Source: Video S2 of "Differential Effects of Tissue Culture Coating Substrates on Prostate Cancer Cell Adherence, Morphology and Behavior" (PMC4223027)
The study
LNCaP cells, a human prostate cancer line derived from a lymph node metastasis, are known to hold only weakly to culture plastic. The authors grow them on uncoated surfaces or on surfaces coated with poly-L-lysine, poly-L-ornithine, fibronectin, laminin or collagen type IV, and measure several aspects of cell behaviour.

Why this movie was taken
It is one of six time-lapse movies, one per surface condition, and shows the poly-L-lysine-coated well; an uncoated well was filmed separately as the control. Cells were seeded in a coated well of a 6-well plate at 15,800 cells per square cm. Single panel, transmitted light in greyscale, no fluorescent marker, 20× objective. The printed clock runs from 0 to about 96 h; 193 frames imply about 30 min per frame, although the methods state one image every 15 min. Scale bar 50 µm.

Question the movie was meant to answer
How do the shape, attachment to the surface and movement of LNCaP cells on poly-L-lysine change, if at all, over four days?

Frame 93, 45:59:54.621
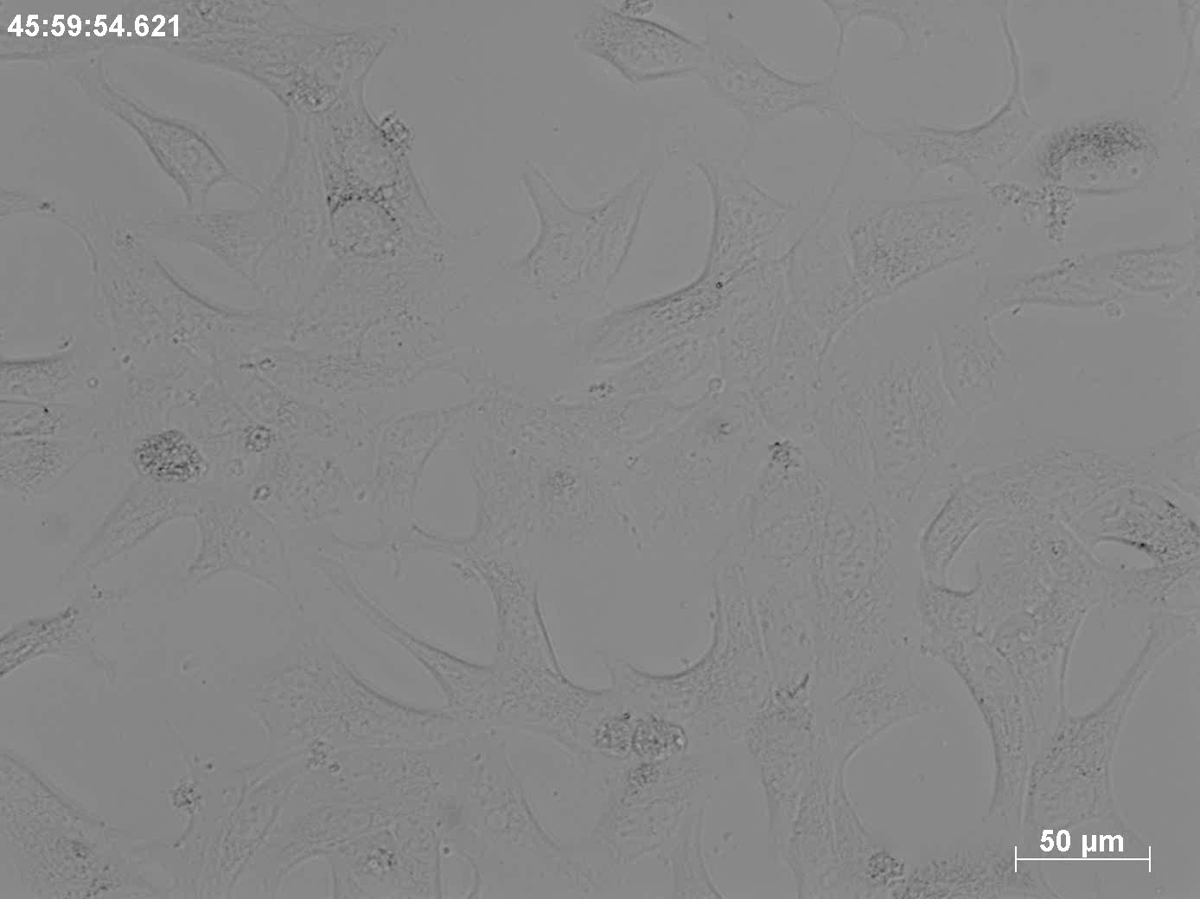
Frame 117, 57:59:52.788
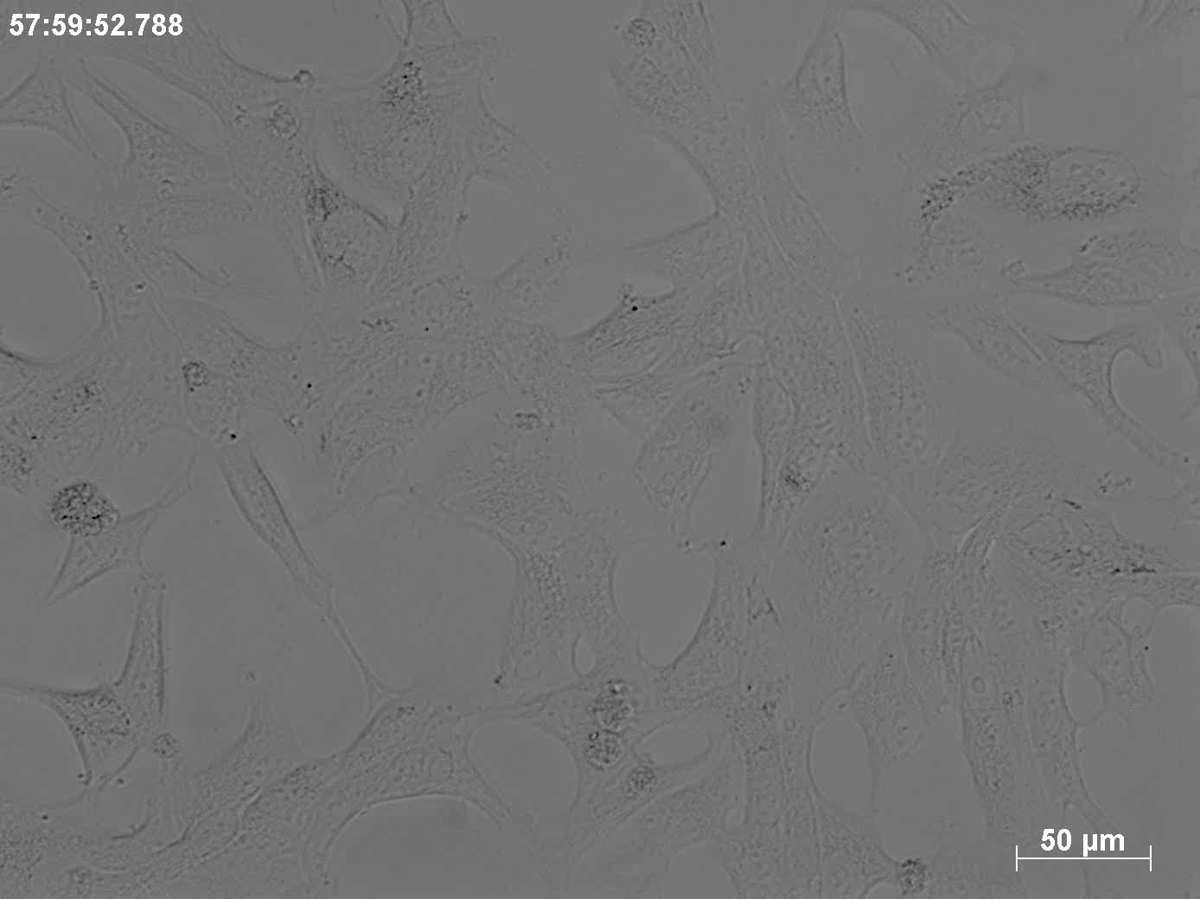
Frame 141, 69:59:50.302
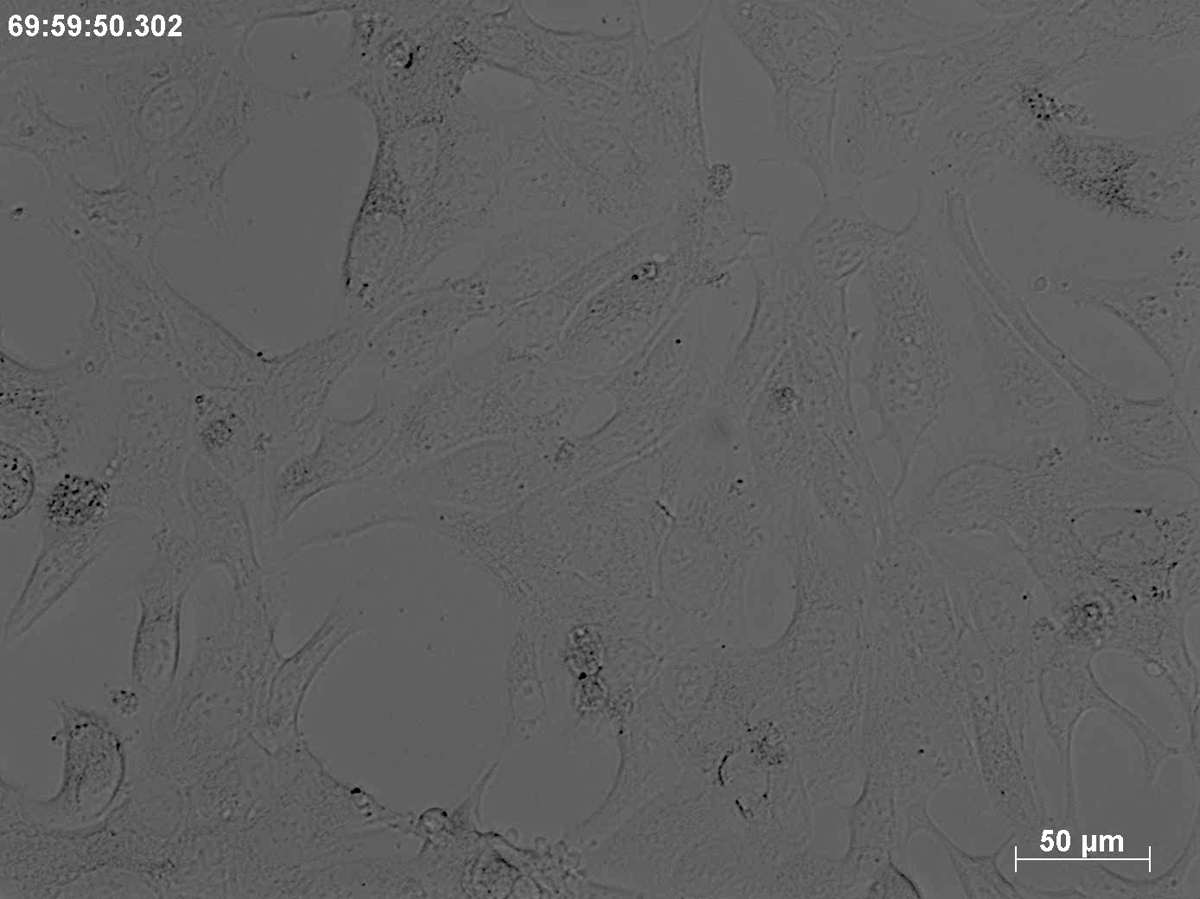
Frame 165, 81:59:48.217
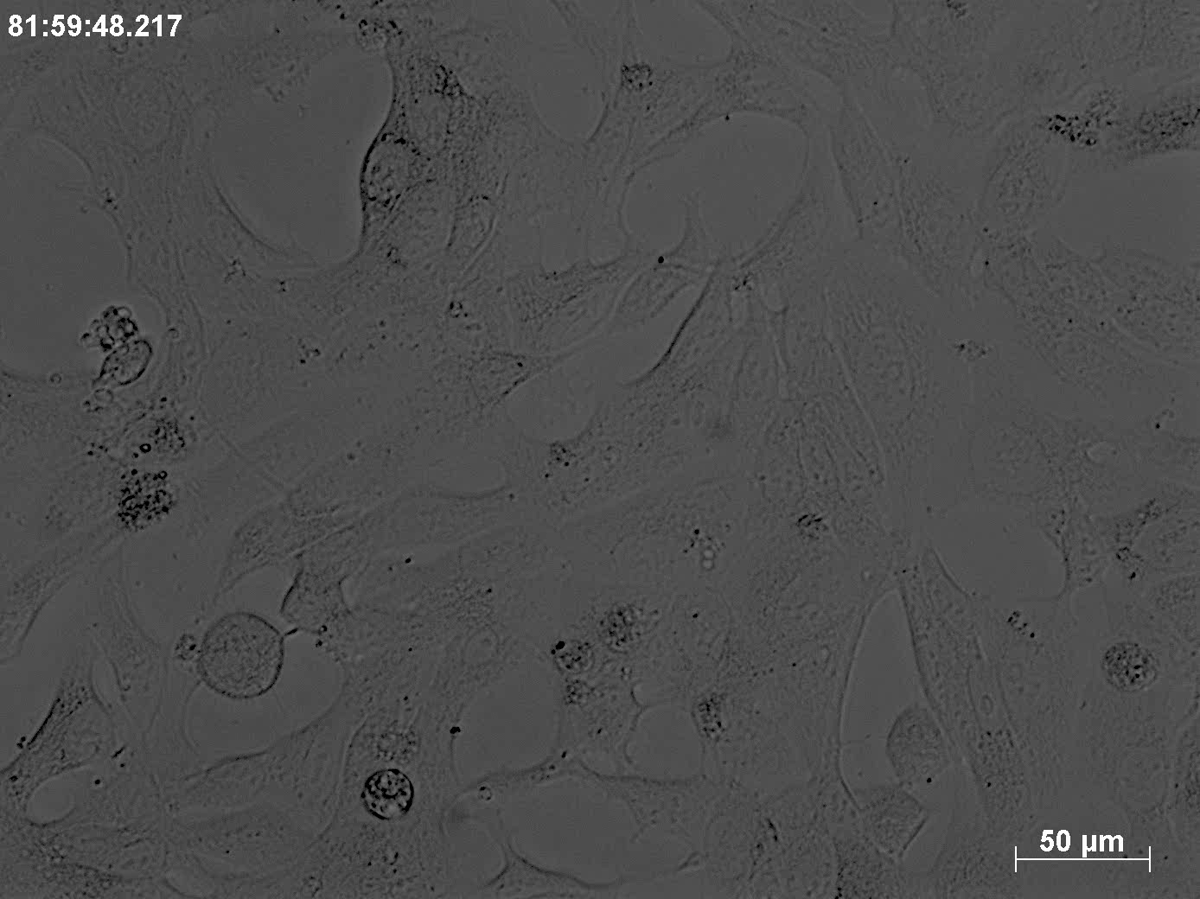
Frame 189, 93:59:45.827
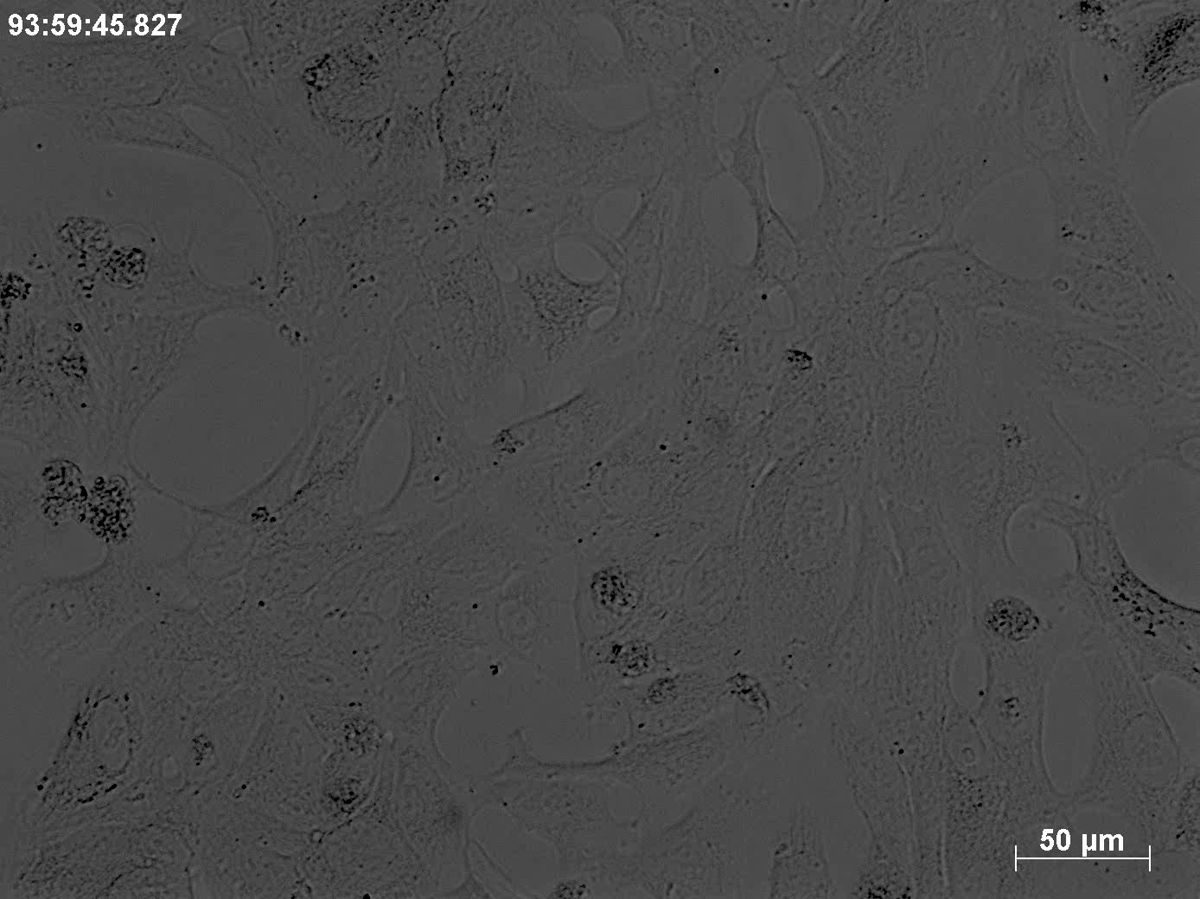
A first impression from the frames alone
Some mitosis-like roundings last 2.5 to about 5 h instead of about half an hour. Seen: most rounded cells become pairs within one or two frames. Three stay round for roughly 2.5 to 5 h before two cells appear. The first acquires a waist at 49 h. The large sphere persists through 82 and 85 h, and its division is less clear. Known: prolonged mitosis follows spindle-checkpoint delay, high chromosome number or light stress, and can arrest or alter the daughters. Inference: a subset of the line, perhaps the larger polyploid cells, struggles in mitosis. All three cases fall after 46 h, so cumulative imaging stress or medium ageing is an alternative.

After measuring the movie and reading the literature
A few dividing cells stay round for hours
Most of these prostate cancer cells round up and split within about an hour, but 4 of 46 counted in this one well stayed a ball for about 2.5 to 6 hours before splitting, with no detectable link to cell size; why is untested.

The cause of what follows is untested: the movies carry no chromosome or spindle marker, and light dose and medium were not varied.

Most LNCaP cells in this poly-lysine well round up, split and flatten so fast that a 30-minute movie catches the ball in one or two frames. The first reader saw three that did not, and all three are real. One stayed round 2.5-3 h before a furrow, one 5-6 h, one 3-4 h. Each gave two cells that flattened, including the large sphere whose division had seemed doubtful. A fourth, at 60-63 h, blebbed while round and then divided. Each can be followed frame to frame, so different cells rounding in turn is excluded.

I scored the well with a circle detector and visual inspection. Of 46 divisions, 42 were round for one or two frames and 4 for 6 to 11: 8.7%, interval 2-21%. The empty gap between should not be read as two classes, because other wells contain intermediate cases.

The proposed causes mostly came out against. Slow and fast mothers have similar rounded radii, and the largest sphere was round for one frame. All four slow cells are late, but 26 of 30 late divisions are normal and the early/late difference is not significant (p = 0.28). Published light effects are minutes, with blue fluorescence light. Light or ageing is not excluded.

In other wells, one ornithine cell of about 37 took 2-3 h, one laminin cell 1.5-2.5 h, and one fibronectin cell stayed round about 8 h and fragmented. Uncoated plastic gave none beyond about 1.5 h. The same detector settings recover 4 of 4 slow cells in the main movie, but crowding may hide some on plastic. With one field per well, no coating difference is significant.

That these are delayed mitoses I put at about 95%. That a chromosome-attachment error held the checkpoint is inference, about 65%, by analogy with marked and drugged cells in PMC9066052.

The source paper's text and Figs 2-6 show shape, impedance, confluence and nuclear area, with no division timing. Larger nuclei and slower growth on poly-lysine fit a mitotic problem but do not show one. What is left as new is a small count in one more cell line: modest interest.

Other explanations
(a) Cumulative light stress or medium ageing, about 20%, not excluded. For: 4 of 4 PLL cases are after 46 h, as are the ornithine and fibronectin ones; light can prolong mitosis. Against: 26 of 30 late divisions are short, early/late p = 0.28, Spearman 0.04; published effect was 488 nm fluorescence, 19.8 to 28.8 min on average. The deciding test (several light doses, medium change) cannot be run. (b) Coating-specific effect, about 10%. For: 4/46 here, 0 in about 22 uncoated; all clear cases are on coated wells. Against: not significant, one field per well. (c) Different cells rounding in turn at one place, under 1%: excluded for 4 of 4 by tracking. (d) Detachment or death rather than mitosis, about 3% for PLL, where 4 of 4 yield two spreading cells; open for the fibronectin cell. (e) Clock error: Methods say 15 min, the printed clock 30 min; if wrong, durations halve but the contrast stays.

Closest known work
Nearest opened: PMC9066052 (passages): misaligned ensheathed chromosomes delay mitosis through the checkpoint in RPE-1 (66 vs 27 min) and arrest HCT116 for prolonged periods; same kind of delay, but drug-induced and with markers. PMC3180452 (passages): HeLa median mitosis 52 min; its method allows events of 200-600 min; different line, chromatin marker. PMC10620154 (passages): light prolongs RPE1 mitosis; rival cause, much smaller effect. PMC9561175 (passages): taxane-induced block in prostate cancer cells; no untreated LNCaP timing in the passages found. PMC4946878 (abstract only): prolonged mitosis triggers p53-dependent arrest; daughters not followed here. Left as new: only the count of 4 in 46 in unlabelled, undrugged LNCaP on poly-lysine. My four searches gave no LNCaP mitosis-length distribution; that is a limited search.

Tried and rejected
Measurements against the first reading: no size link, largest cell fast, no significant link to time. Against a coating reading: PLL vs uncoated and vs ornithine not significant. Against a separate slow class: the gap at 3-5 frames in PLL rests on 4 cells and other wells have intermediate cases. Low-threshold detection on other wells returned mostly holes and interphase cells, so thresholds were raised and montages scored by eye; other-well counts are approximate. Apparent tripolar division at f131 is two neighbours rounding about a frame apart. The long bright sphere at f154-170 is a dying cell. Not run: daughter fate, ploidy, spindle state, light dose, blinded rescoring.

